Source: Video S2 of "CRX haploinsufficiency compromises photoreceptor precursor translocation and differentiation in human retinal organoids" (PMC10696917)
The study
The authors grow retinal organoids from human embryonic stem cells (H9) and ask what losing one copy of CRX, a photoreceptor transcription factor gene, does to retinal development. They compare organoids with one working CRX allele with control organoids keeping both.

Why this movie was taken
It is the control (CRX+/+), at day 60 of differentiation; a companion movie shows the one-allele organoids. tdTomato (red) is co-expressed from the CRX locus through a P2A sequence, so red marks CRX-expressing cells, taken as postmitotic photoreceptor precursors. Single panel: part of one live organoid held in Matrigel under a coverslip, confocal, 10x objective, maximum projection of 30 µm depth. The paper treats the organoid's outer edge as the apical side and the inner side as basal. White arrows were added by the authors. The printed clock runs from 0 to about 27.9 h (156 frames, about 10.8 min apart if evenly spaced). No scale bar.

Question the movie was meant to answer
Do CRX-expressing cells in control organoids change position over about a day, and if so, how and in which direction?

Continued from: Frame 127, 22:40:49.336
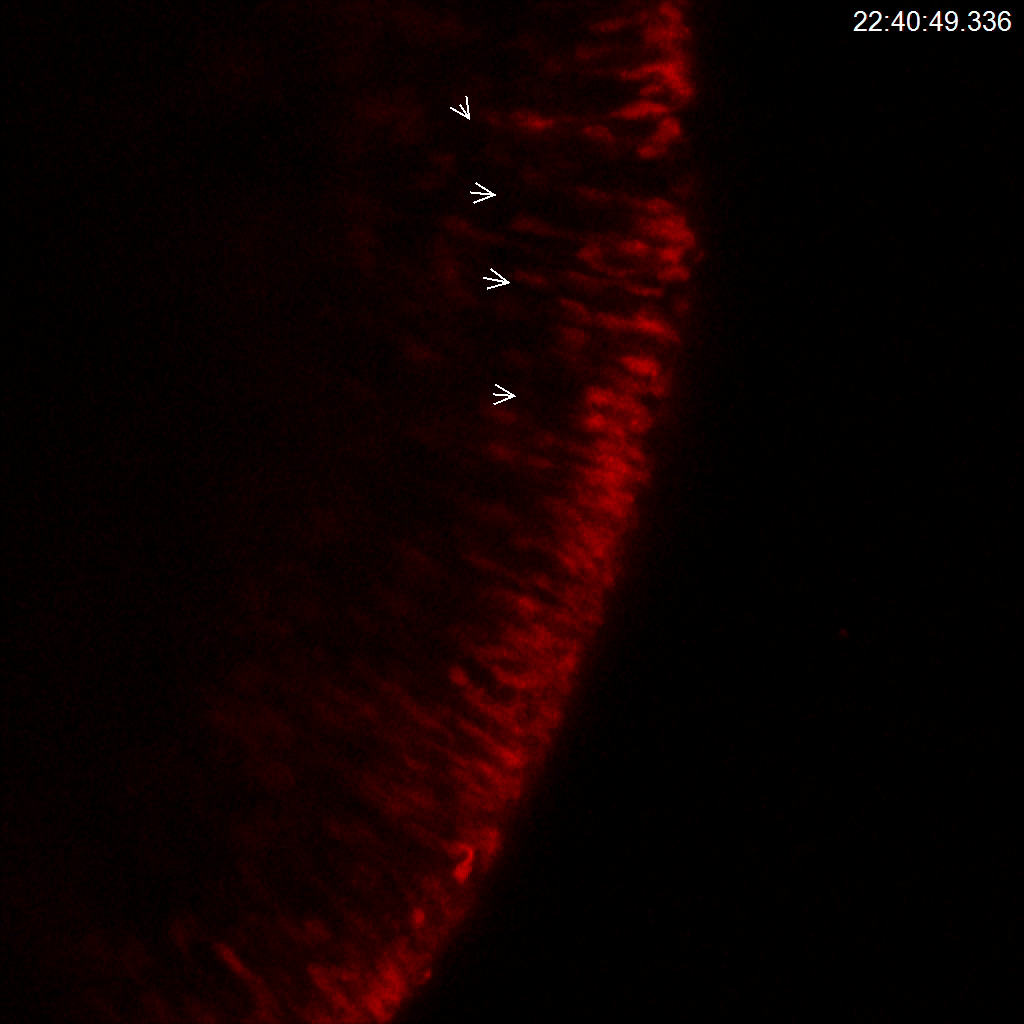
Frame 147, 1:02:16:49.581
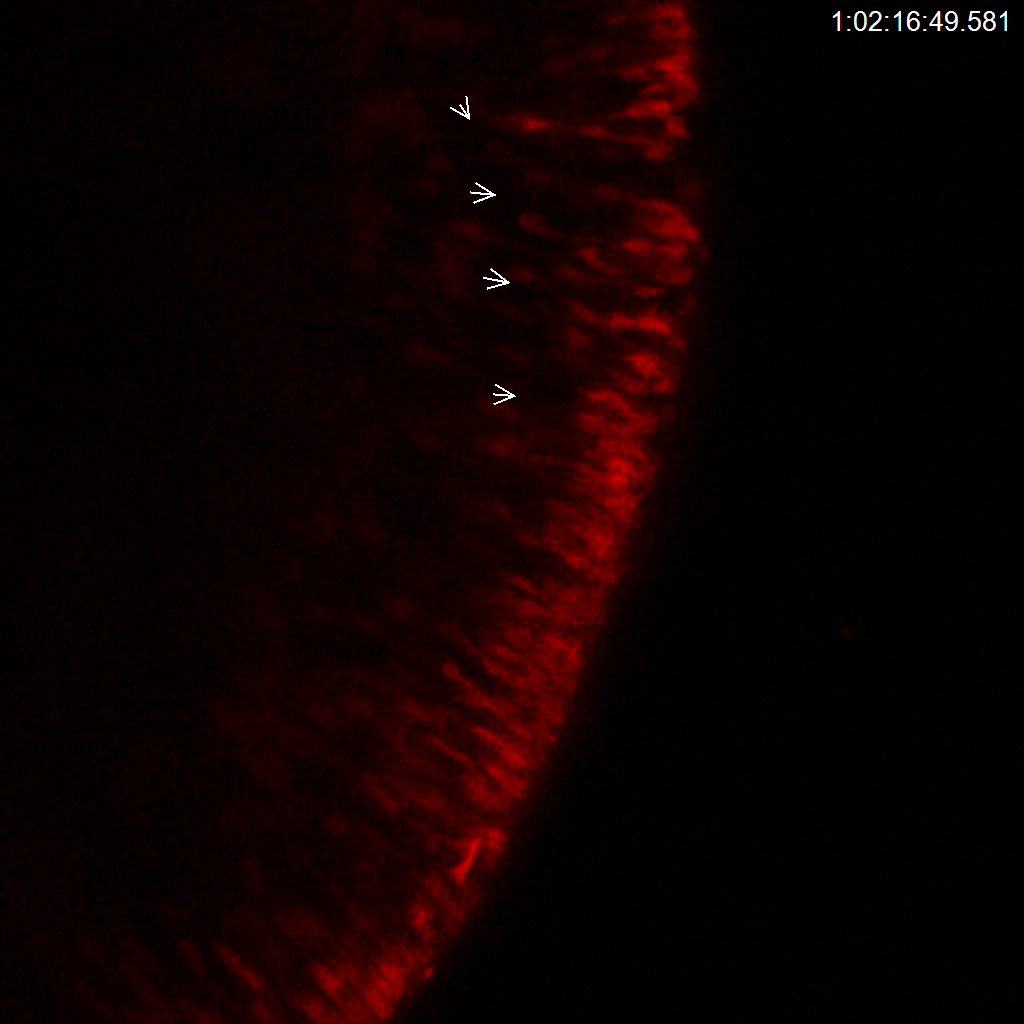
The CRX-expressing precursors keep making small movements on radial processes, now with a net basal bias in the few that can be followed. The uppermost precursor makes one more brief apical run, peaking near 24:05, then slides back within about an hour and ends slightly deeper than it began, with its spindle gathered into a compact soma. The next precursor toward the band keeps retreating basally until about 24:40, which restores roughly the depth it held before its apical move.

The knob-like precursor at the basal border of the lower band lengthens into a club, its stalk running into the band. Its basal tip creeps inward by several percent of its depth in the first two hours and then holds, while the adjacent apical edge barely moves. The cell may be sliding its soma on an apically anchored process, or only stretching. The dark gap beside its stalk persists, so an unlabelled cell could still lie there.

The link from the uppermost cell to the band now looks more continuous partly because this neighbouring precursor has stretched a thin extension toward the edge. It is therefore weak evidence for the uppermost cell's own apical process. The second to fourth marked cells show no clear advance.

Nearer the edge, the hooked precursor straightens again, so that bend was reversible. The band holds, without collective apical migration.

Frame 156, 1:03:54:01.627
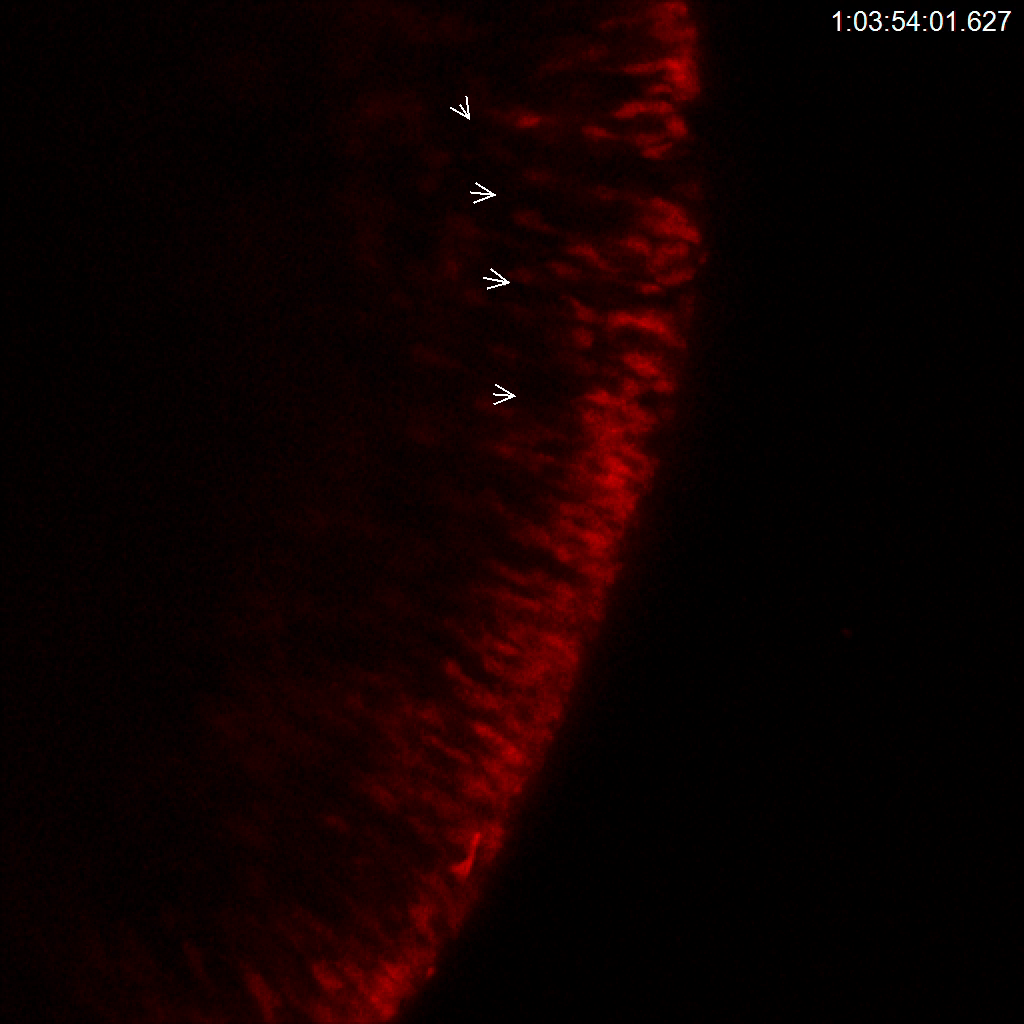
The CRX-expressing precursors end the recording with their somata mostly parked while their processes and neighbours keep rearranging. The uppermost precursor stays compact and holds depth to within a small basal slip. The faint signal linking it to the neighbouring precursor breaks into a gap, so a process has thinned or left the imaged depth, or the link was partly overlap. The club-shaped precursor at the lower band's basal border stops creeping inward, which leaves stretching as likely as somal translocation.

In the apical band, precursors next to the uppermost cell bow around a dark gap, and a rod-like one farther along curves. Unlabelled progenitors rounding up near the apical surface could cause this, but they are invisible here.

Over about 28 hours, the clearest migration is one cell's apical advance and partial basal return, followed by three smaller excursions of the same kind, with a neighbour making one excursion on a different schedule. Control precursors can therefore move both ways, individually and in bursts, within a stable band; these few cells establish no population-wide direction.

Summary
CRX switches on as retinal cells become postmitotic photoreceptor precursors. In this day-60 wall, most precursors form a band at the apical edge, with dimmer, radially elongated ones scattered more basally. The band persisted for 27.9 h while its cells kept reshaping. The uppermost marked precursor waited about an hour, then advanced apically until about 5 h, covering roughly a quarter of its distance to the edge. It held there until about 6:30, then slid back basally until about 10 h. After a pause to about 15:30 it made three smaller apical runs, peaking near 18:00, 22:00 and 24:05, each followed by a retreat. It ended within about a tenth of its starting depth, slightly closer to the edge. The next precursor toward the band advanced and returned once (about 16:45 to 24:40), out of step with it. The slender shapes and intermittent strands fit somata sliding on retained processes, but motors and attachments are not visible. In newborn mouse retina, apical runs are fast and dynein-driven and basal returns slower and probably passive [PMC8356022]; here the first advance and return each took three to four hours. At the second arrow, a faint body jumped apically near 15 h but soon separated into two strands, so that movement is uncertain. A lower precursor's small basal creep stopped by about 24:40. The whole wall shifted outward, fastest before about 15 h, similarly to a speck outside the organoid, so much of the apparent outward movement is drift.

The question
Partly answered. CRX-expressing cells can change position: one marked precursor and one unmarked neighbour moved apically and then back basally, on different schedules and with little net change. Compared with the fixed arrows, marked cells appear to end closer to the outer side, but the apical edge and the outside speck shift similarly. Relative to the edge, the fourth cell gains little, and the second and third are too dim or overlapped to follow securely. The movie therefore supports individual, bidirectional movement. It does not establish net apical migration of the population, nor exclude slower migration or movement hidden in the projection. In the companion one-allele movie, the edge also shifts outward, yet an arrowed cell ends clearly more basal, so drift does not explain that movement. One organoid of each kind cannot show a genotype effect.

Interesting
1. A bright precursor near the lower apical edge changes from compact (0 h) to rod-like (15:28), hooked (22:40) and tapered with a thin extension (27:54). It may be remodelling processes or squeezing around neighbours. The shape change is fairly certain, its cause unknown. Sparse membrane labelling with actomyosin inhibition would test this.

2. The uppermost precursor's later apical runs peak about 4 h and then about 2 h apart and get smaller. This could be dynein-driven pulling against crowding neighbours, or chance. The runs are fairly certain, any rhythm is not. Nuclear tracking of many sparsely labelled cells, with and without dynein inhibition, would test it.

3. Deep CRX-reporter signal falls by roughly an eighth to a quarter, while the band stays bright. The companion movie shows the same pattern more strongly, so this is not special to two CRX alleles. Deep cells might lower CRX expression, die or leave the imaged depth, but worsening focus, or bleaching offset by new reporter in the band, could do the same. Confidence in the cause is low. Deeper z-stacks with a constitutive nuclear reporter and a death marker would distinguish these.

